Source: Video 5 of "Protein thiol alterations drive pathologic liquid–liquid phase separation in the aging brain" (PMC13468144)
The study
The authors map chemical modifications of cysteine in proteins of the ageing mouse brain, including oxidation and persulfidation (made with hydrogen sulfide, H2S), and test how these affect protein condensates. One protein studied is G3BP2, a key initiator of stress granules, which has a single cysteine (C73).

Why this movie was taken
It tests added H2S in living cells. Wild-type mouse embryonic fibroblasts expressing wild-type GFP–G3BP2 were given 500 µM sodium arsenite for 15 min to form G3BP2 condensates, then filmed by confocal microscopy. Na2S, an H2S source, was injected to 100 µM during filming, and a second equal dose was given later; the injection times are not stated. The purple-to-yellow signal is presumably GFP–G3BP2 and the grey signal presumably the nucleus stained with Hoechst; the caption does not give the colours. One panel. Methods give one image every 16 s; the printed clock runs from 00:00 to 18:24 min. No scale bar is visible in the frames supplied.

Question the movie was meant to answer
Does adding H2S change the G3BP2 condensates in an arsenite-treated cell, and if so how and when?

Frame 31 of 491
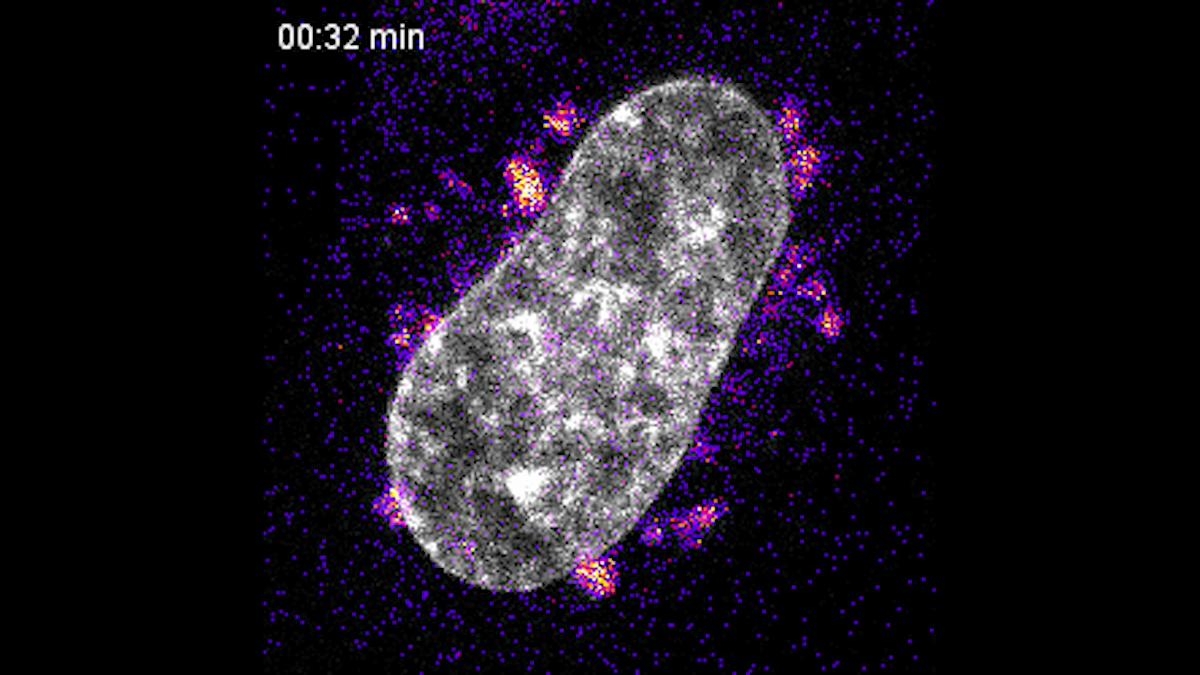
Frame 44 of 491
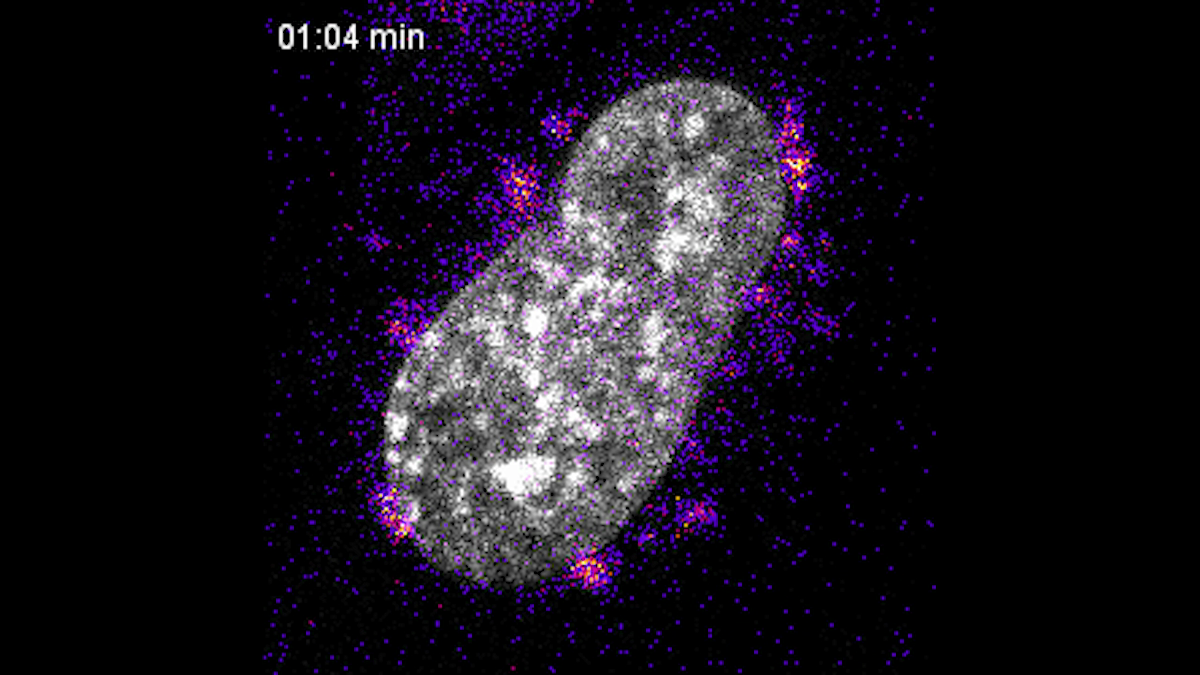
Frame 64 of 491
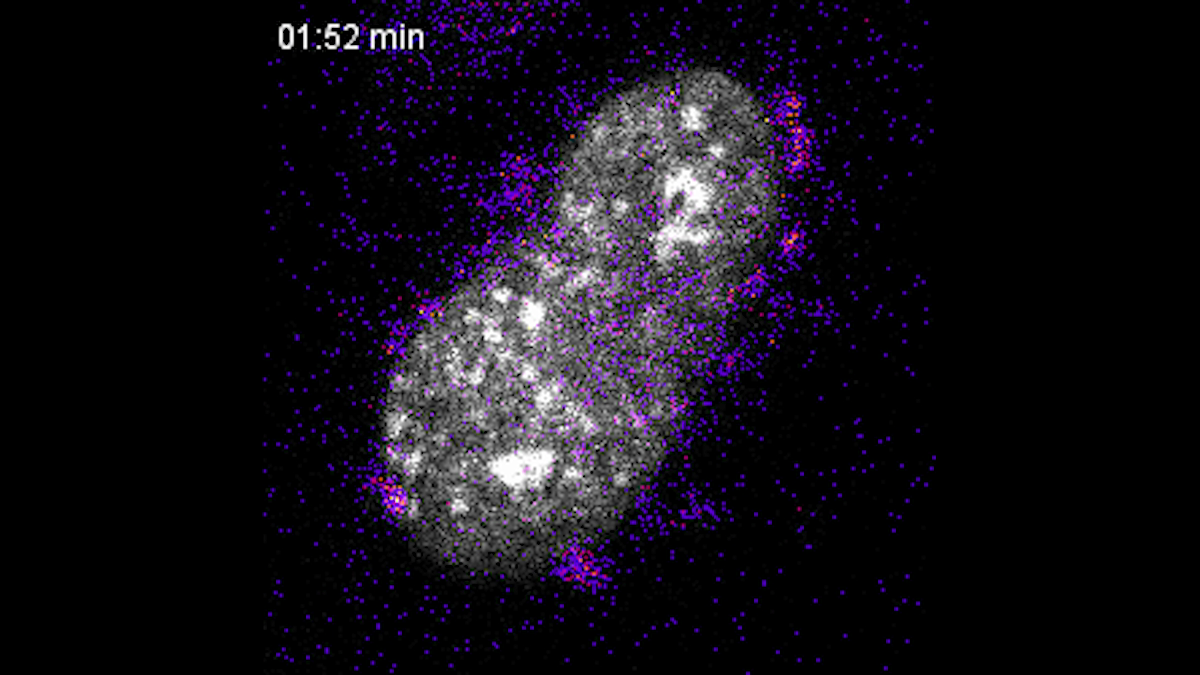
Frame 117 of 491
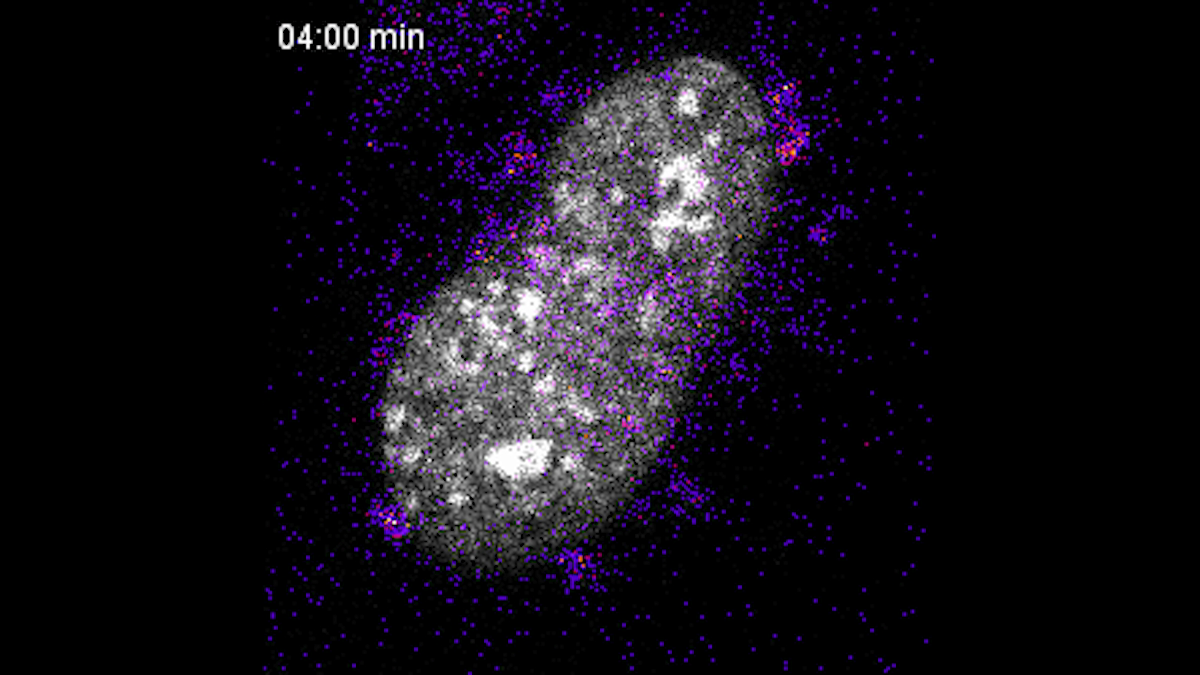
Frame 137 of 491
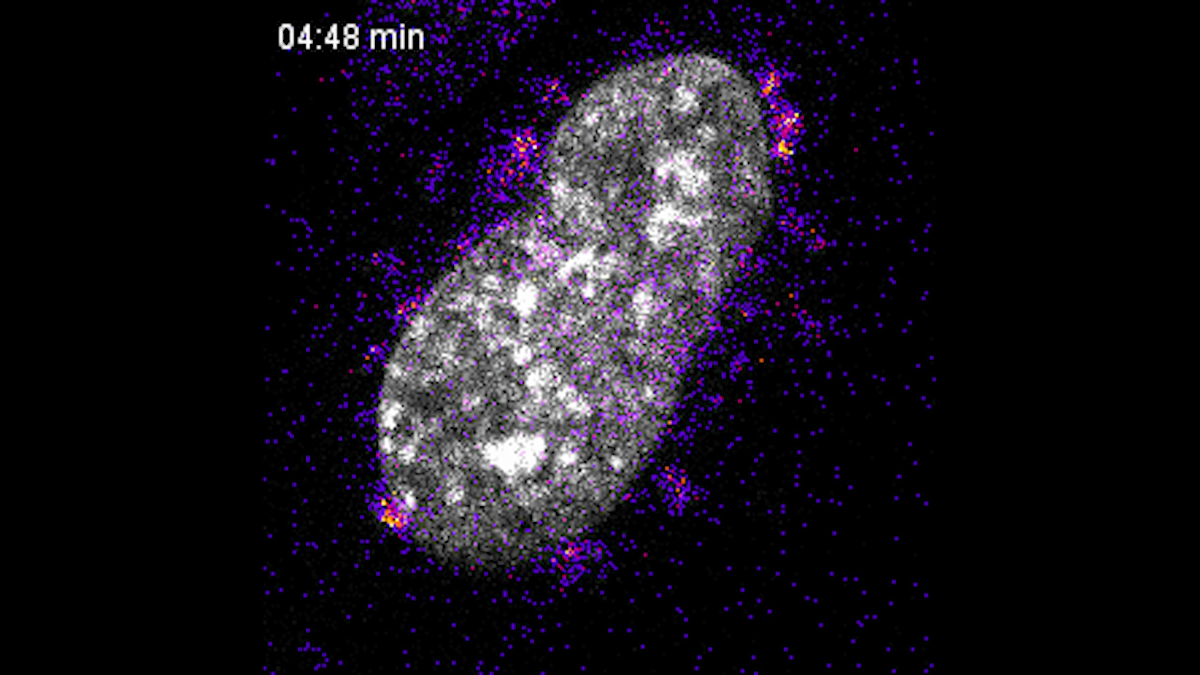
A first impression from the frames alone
Condensate signal and nuclear focus come apart during the first dip and recovery. Frames: between about 02:08 and 02:56 the visible condensate signal roughly halves while the chromatin pattern changes little (frames 71, 85). On the return, condensates at 04:00–04:16 stay dimmer than during the fall at a similar nuclear view. A pure section shift should give the same condensate signal at the same chromatin pattern in both directions. Inference: this lag is the movie's best hint of real G3BP2 loss and regrowth. Small granules at the nuclear edge could still respond to a height change too small to alter the chromatin.

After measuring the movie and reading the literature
Granule fade after H2S mostly tracks lost focus
In the one cell filmed, stress granules fade and return nearly in step with the microscope's view sliding off the middle of the nucleus and back, and the small delay in their return is too weak in the first dip to show that granules really dissolved and regrew.

What cannot be tested comes first: there is no z-stack, no raw data, no second WT movie, and no C73S cell that made the same focus trip. This is 1 cell with 2 dips.

Stress granules lie beside a tall nucleus, and a confocal section catches a thin slice. If the slice moves, granules fade without dissolving. The first reader suggested that a lag between granules and chromatin, in the first dip, is the best hint of real G3BP2 loss and regrowth.

The description is partly right. Toward the trough, bright-granule signal halves (9.5 to 4.7), but ring GFP without a threshold falls 21%. Chromatin correlation stays near 0.96, yet the nuclear edge still blurs and Hoechst dims, so the section is still moving.

Is the return dimmer at the same height? In dip 1 the ratio is 0.90 by edge or Hoechst and 0.97 by GFP over the nucleus; fitted alone, 4 of 4 intervals include 1. Dip 2 goes against me: x0.79 to x0.94, with 4 of 4 intervals excluding 1 in fits without slow decline. Pooled fits that allow slow decline give x0.90 to x0.98, and two of five exclude 1 clearly. Slow loss or bleaching, tilt, or true partial loss could each supply this; I cannot separate them.

The larger pattern is seen in 2 of 2 dips: focus gauges fitted on the fall predict the rise (r 0.96-0.99), and one dip predicts the other (r 0.93-0.99), though levels are off by up to 18% and frame-to-frame changes agree only moderately (0.63). In a fixed granule-free band, diffuse GFP falls from 0.40 to 0.17 and later returns to 0.37. Dissolution in a fixed plane should not drain the surrounding cytoplasm. GFP over the nucleus rises; I infer that cytoplasm enters the section, but dispersed protein could add to it.

In the C73S movie, one defocused frame cuts nuclear and granule signal together and both return at once: defocus can mimic loss. That cell also drifts slowly and its granules dim late (540 to 285), so it is not a clean control.

The paper reports dissolution and reformation. Its Fig. 5d shows another WT cell whose section may also change, by eye only. The in vitro droplets and population recovery assays are untouched.

Conclusion: most of the dip in this cell is a height change of unknown cause, a known kind of artefact. The dip-1 lag does not establish regrowth; a modest real loss remains possible.

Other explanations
A. Real partial loss and slow regrowth on top of the height change (about 15%). For: the dip-2 lag; pooled lag about 10%; granule pattern after dip 1 correlates only 0.26-0.47 with before, while it is 0.78 across dip 2. Against: dip-1 intervals include 1; diffuse GFP falls rather than rises.

B. Dissolution alone, with focus unrelated (under 5%). Against: chromatin section changes and returns in step, 2 of 2 dips.

C. Slow bleaching or gradual granule loss (likely contributor to the lag). For: fitted x0.67-0.83 per 1000 s; edge-matched levels fall in order 1, 0.90, 0.89, then 0.77 of fall 2. Against: Hoechst and area matching put fall 2 back at 0.96-0.97.

D. The treated cell itself changes height or nuclear shape (overlaps with the main reading; not separable from stage focus here).

E. Threshold exaggeration (shown as contributor: a halving becomes -21%).

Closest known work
Nearest: PMC13468144 (source, opened): same movie, reports dissolution and reformation; the focus dependence and the lag are not addressed in what I read. PMC5943362 (opened in passages): thermal drift and 3D cell motion take cells out of focus in time-lapse; same kind of artefact, bright-field, no granules. PMC13329889 (opened in passages): SUMOylation promotes G3BP2 granule disassembly; different modification, no H2S. PMC10022679 (search abstract only): axial drift is common and correctable in 3D movies. What is left as new is only the measurement that this movie's dips follow focus; the type of artefact is known. Searches found no other live H2S granule movie.

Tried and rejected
First colour decoding gave no output; replaced by a lookup. First C73S run used a wrong crop and is discarded (redone). In the redone run the C73S section also drifts slowly (correlation with 00:32 falls to about 0.4) and granule signal falls 540 to 285 by the end; this is neither a clean stable control nor a dip. Principal components drift with time and were not used as height. Nearest-chromatin matching favours neighbouring times. The brightness-gated diffuse measure (0.30 to 0.20) was replaced by a fixed granule-free band. Lobe-by-lobe lags were mixed: upper 0.87 by edge and 0.97 by Hoechst, lower 0.93 and 0.84 in dip 1; 0.68-0.92 in dip 2.

